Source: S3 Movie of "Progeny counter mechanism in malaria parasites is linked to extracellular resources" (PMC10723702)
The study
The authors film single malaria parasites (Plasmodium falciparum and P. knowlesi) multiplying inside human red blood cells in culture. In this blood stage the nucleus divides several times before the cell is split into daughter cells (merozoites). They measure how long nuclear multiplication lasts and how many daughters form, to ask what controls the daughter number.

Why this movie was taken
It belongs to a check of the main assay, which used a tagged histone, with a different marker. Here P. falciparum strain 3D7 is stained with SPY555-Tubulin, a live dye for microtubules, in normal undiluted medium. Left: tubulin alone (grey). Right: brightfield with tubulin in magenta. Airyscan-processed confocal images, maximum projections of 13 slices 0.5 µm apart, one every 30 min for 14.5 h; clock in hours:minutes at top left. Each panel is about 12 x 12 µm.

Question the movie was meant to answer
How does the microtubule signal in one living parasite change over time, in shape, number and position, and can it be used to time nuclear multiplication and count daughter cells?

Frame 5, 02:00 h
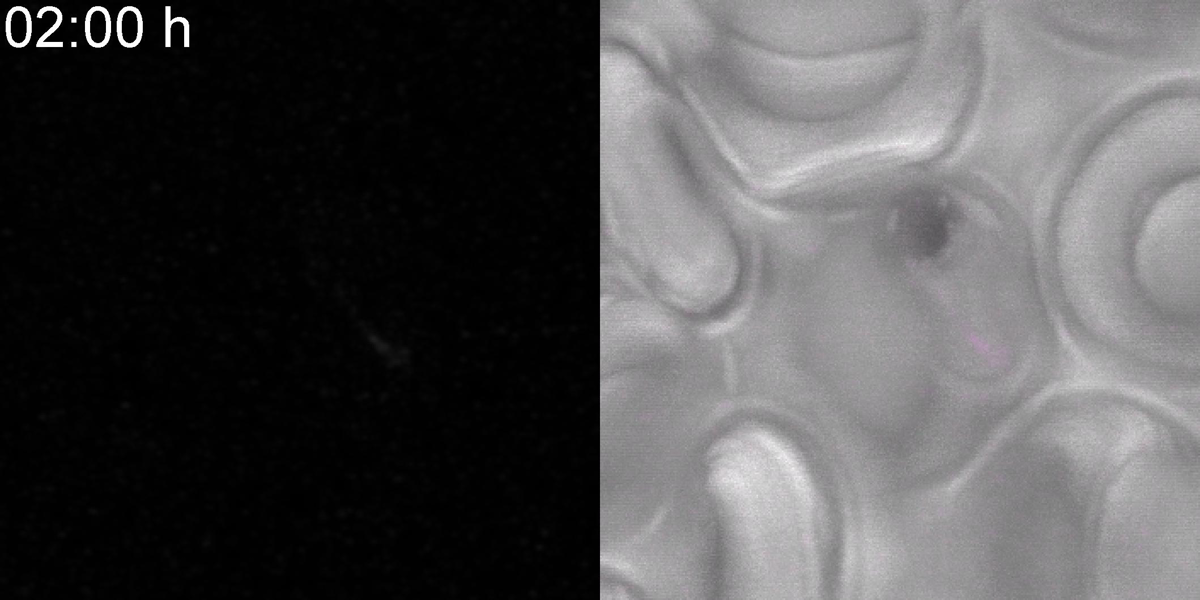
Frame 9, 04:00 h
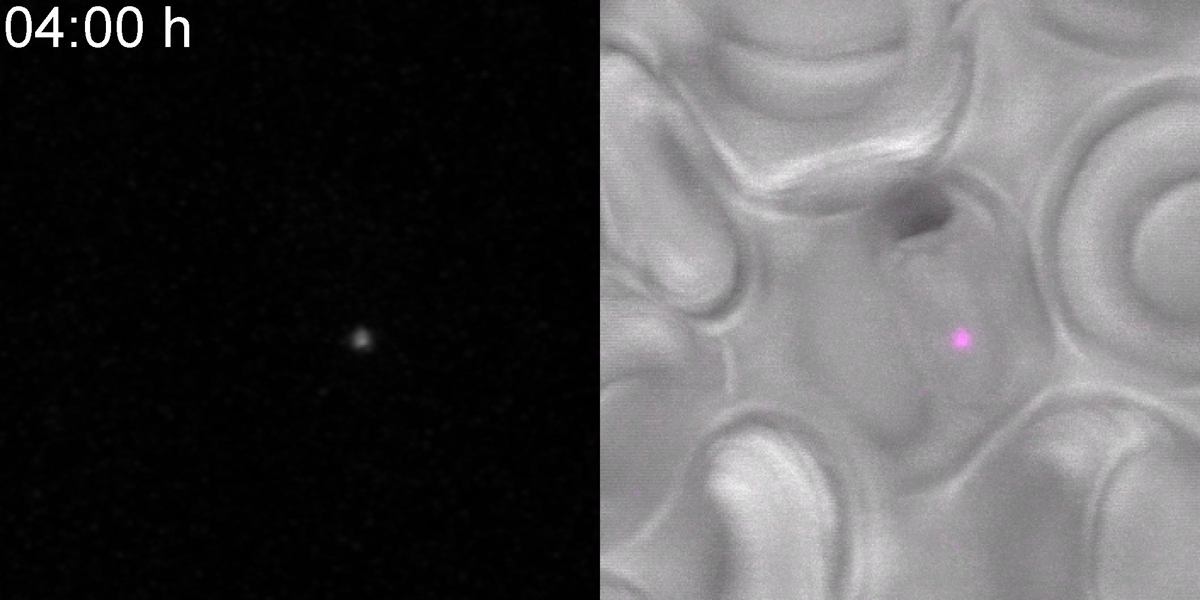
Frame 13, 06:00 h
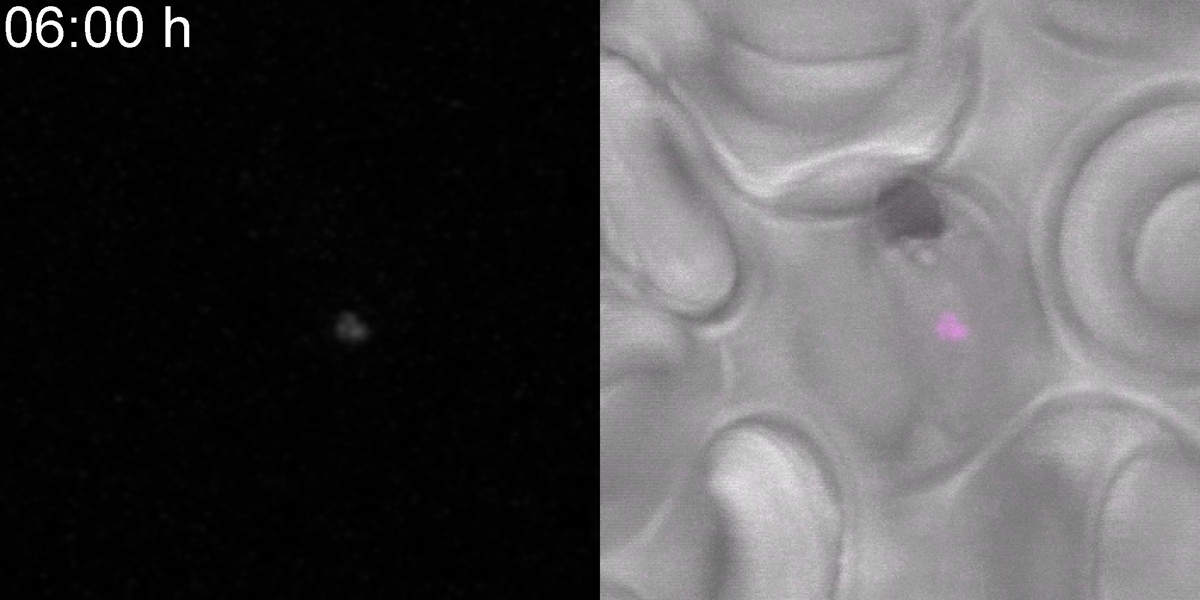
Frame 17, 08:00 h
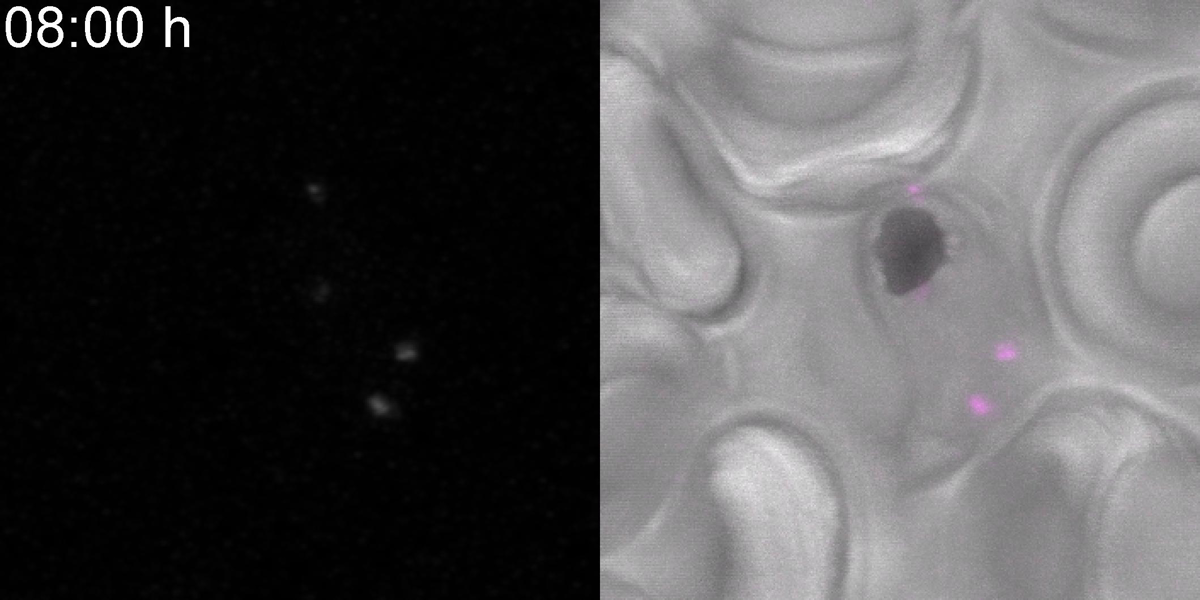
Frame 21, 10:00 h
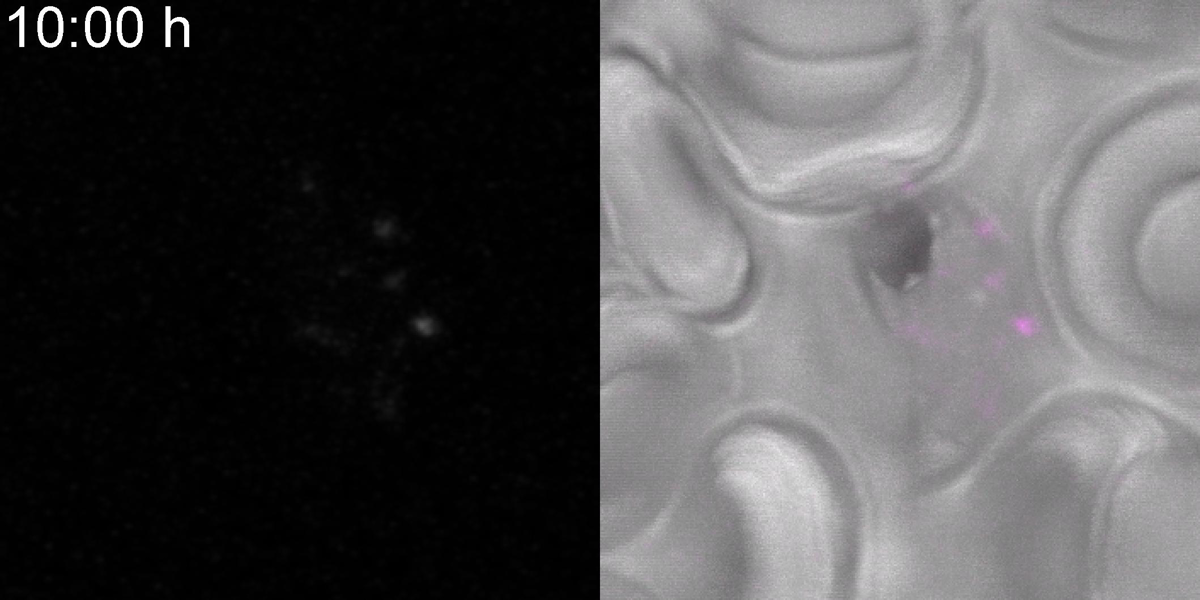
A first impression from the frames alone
The 07:00 line may be two parallel spindles: two lobes before it, and two foci near each end after it. Seen: the compact body is lumpy at 06:00 and two-lobed at 06:30, becomes one thick, dim line at 07:00, then four foci at 07:30-08:00. Two of those foci lie toward the pigment end of the line's axis and two toward the opposite end. Inference: if the 05:00 spray hides a first division, the lobes would be two adjacent spindles that elongate side by side in the same interval and send one sister each to either end. This explains one line giving four foci without very fast plaque duplication. It would also mean that the first two nuclei stay in contact and divide together on the same axis, which is unusual for nuclei expected to act independently. The rival is one spindle whose two daughter nuclei duplicated their plaques almost at once.

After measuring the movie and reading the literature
One spindle line may hide two nuclei
In the one malaria parasite filmed with a microtubule dye, a spindle that looks like the first nuclear division is followed within 30 minutes by four microtubule spots, more than one ordinary division should give, but the flattened images cannot show whether one or two spindles were there.

A malaria parasite in its blood stage divides its nucleus several times before splitting. A microtubule dye shows each division as a cycle: a spray, a compact bright body, a thin dim line as the spindle stretches, then spots in the sister nuclei. The first reader asked whether the 07:00 line in this one cell is really two spindles.

The deciding tests, the separate slices and a nuclear marker in this cell, are not available. The nearest substitute came out against: in the two P. falciparum nuclear movies, sisters stayed 2.3-3.6 um apart in 9 of 9 frames before dividing again, while here the signal is one body until 07:00.

The parts exist, with corrections. The body is lumpy at 06:00-06:30, with three or four lumps, and the two brightest lie along the coming line, not beside each other. The line has one bright core and a weak shoulder. A shoulder does not prove a second spindle: one stretched spindle carries about eleven microtubule branches that do not span it, and the 09:00 line has side signal too. Four spots follow at 07:30 and persist to 08:30. They split two and two by side, but two sit near the middle and one lies 1.6 um beyond the upper end, so they do not mark four fibre ends.

Counting and timing speak for two nuclei. Four spots within 30 minutes are too many for one ordinary division: in 3 of 3 half-hourly movies the second separation comes at least two hours after the first. There are seven or eight spots by 09:30. Brightness peaks at 04:00, 06:30, 08:30 and 10:00. The first compact body disperses 90 minutes after forming, near the published 104-127 minutes for a first spindle; 07:00 would be 210. A hidden first division near 05:00 is thus the largest single explanation, at about 40%.

The one-nucleus readings together are slightly likelier. No stretched line is seen at 05:00. An aborted stretch, then division of a nucleus with duplicated plaques, fits nearly as well, and the authors, who had the slices, a check:00 the first elongation. That two nuclei touch and share an axis is untested.

S3A shows the lobed body and the line but not the frames around them; the passages read do not discuss four spots. A reviewer worried that clumped nuclei hide the first division; the authors replied that it is unambiguous. If this cell is the 6.5 h point in S3E, the shortest of twelve, a 05:00 start would make it 8.5 h. That would touch one validation cell, not the paper's conclusion.

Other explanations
(a) One nucleus at 07:00 with plaques already duplicated, about 30%. For: three to four lobes at 06:00-06:30; the 05:00-05:30 spray could be an aborted extension (repeated short extensions and contractions are described in PfSlp knock-down; about 5% of controls fail). Against: foci are 1.2-2.0 um apart by 08:00, and 7-8 appear by 09:30.

(b) One ordinary spindle, then very fast re-duplication in both sisters, about 25%. For: the authors' reading; one core with two ends; lobes along the axis; an interpolar spindle averages 1.3 pole-to-pole and 11.2 other microtubule branches (PMC10727503), which explains shoulder and splayed ends. Against: four distant foci within 30 min.

(c) Noise, drift or frame errors, about 5%: signals are far above noise and the field is still.

(d) A subset of the two-nucleus reading: nuclei kept in contact and dividing on one axis. Against: 0 of 2 P. falciparum nuclear movies show contact before the second division. Axes at 06:00 were 9 deg apart in S5 but 88 deg apart in S4, so 1 of 2 near-parallel.

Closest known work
Nearest: PMC8473725 (opened, passages read). Same dye, first three divisions live: hemispindle, collapse, extension, then hemispindles in sisters; second and third rounds frequently asynchronous. Left as new: only this one line-to-four-foci step and the chance that one cell's zero time is a cycle late.
PMC10180636 (opened): first-spindle phase 104-127 min in controls; failed extensions in knock-down.
PMC10727503 (opened): interpolar spindle structure; explains a shoulder on one spindle.
PMC10470535 (opened): hemispindles reappear in sisters and collapse at S-phase onset.
PMC13408688 (opened): timing of sister nuclei at the two-nucleus stage; no spindle geometry in passages read.
PMC8967237: tried, not available, not read.

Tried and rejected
Two-Gaussian fits across the line: a second component appears in most segments, but changes side, and the 09:00 line and the 02:30 fibre give similar ones. A second fibre reaching the far upper focus: 2-3 grey levels at 0.6-1.4 um beyond the end, no more than at 06:30. Spot brightness as a spindle count: 34k, 28k, 37k, 48k, 25k, 65k, 77k at 04:00, 04:30, 06:00, 06:30, 07:30, 08:00, 08:30; it varies with stage and dye uptake, so it is weak. Overlap of sisters in the other movies: came out against.

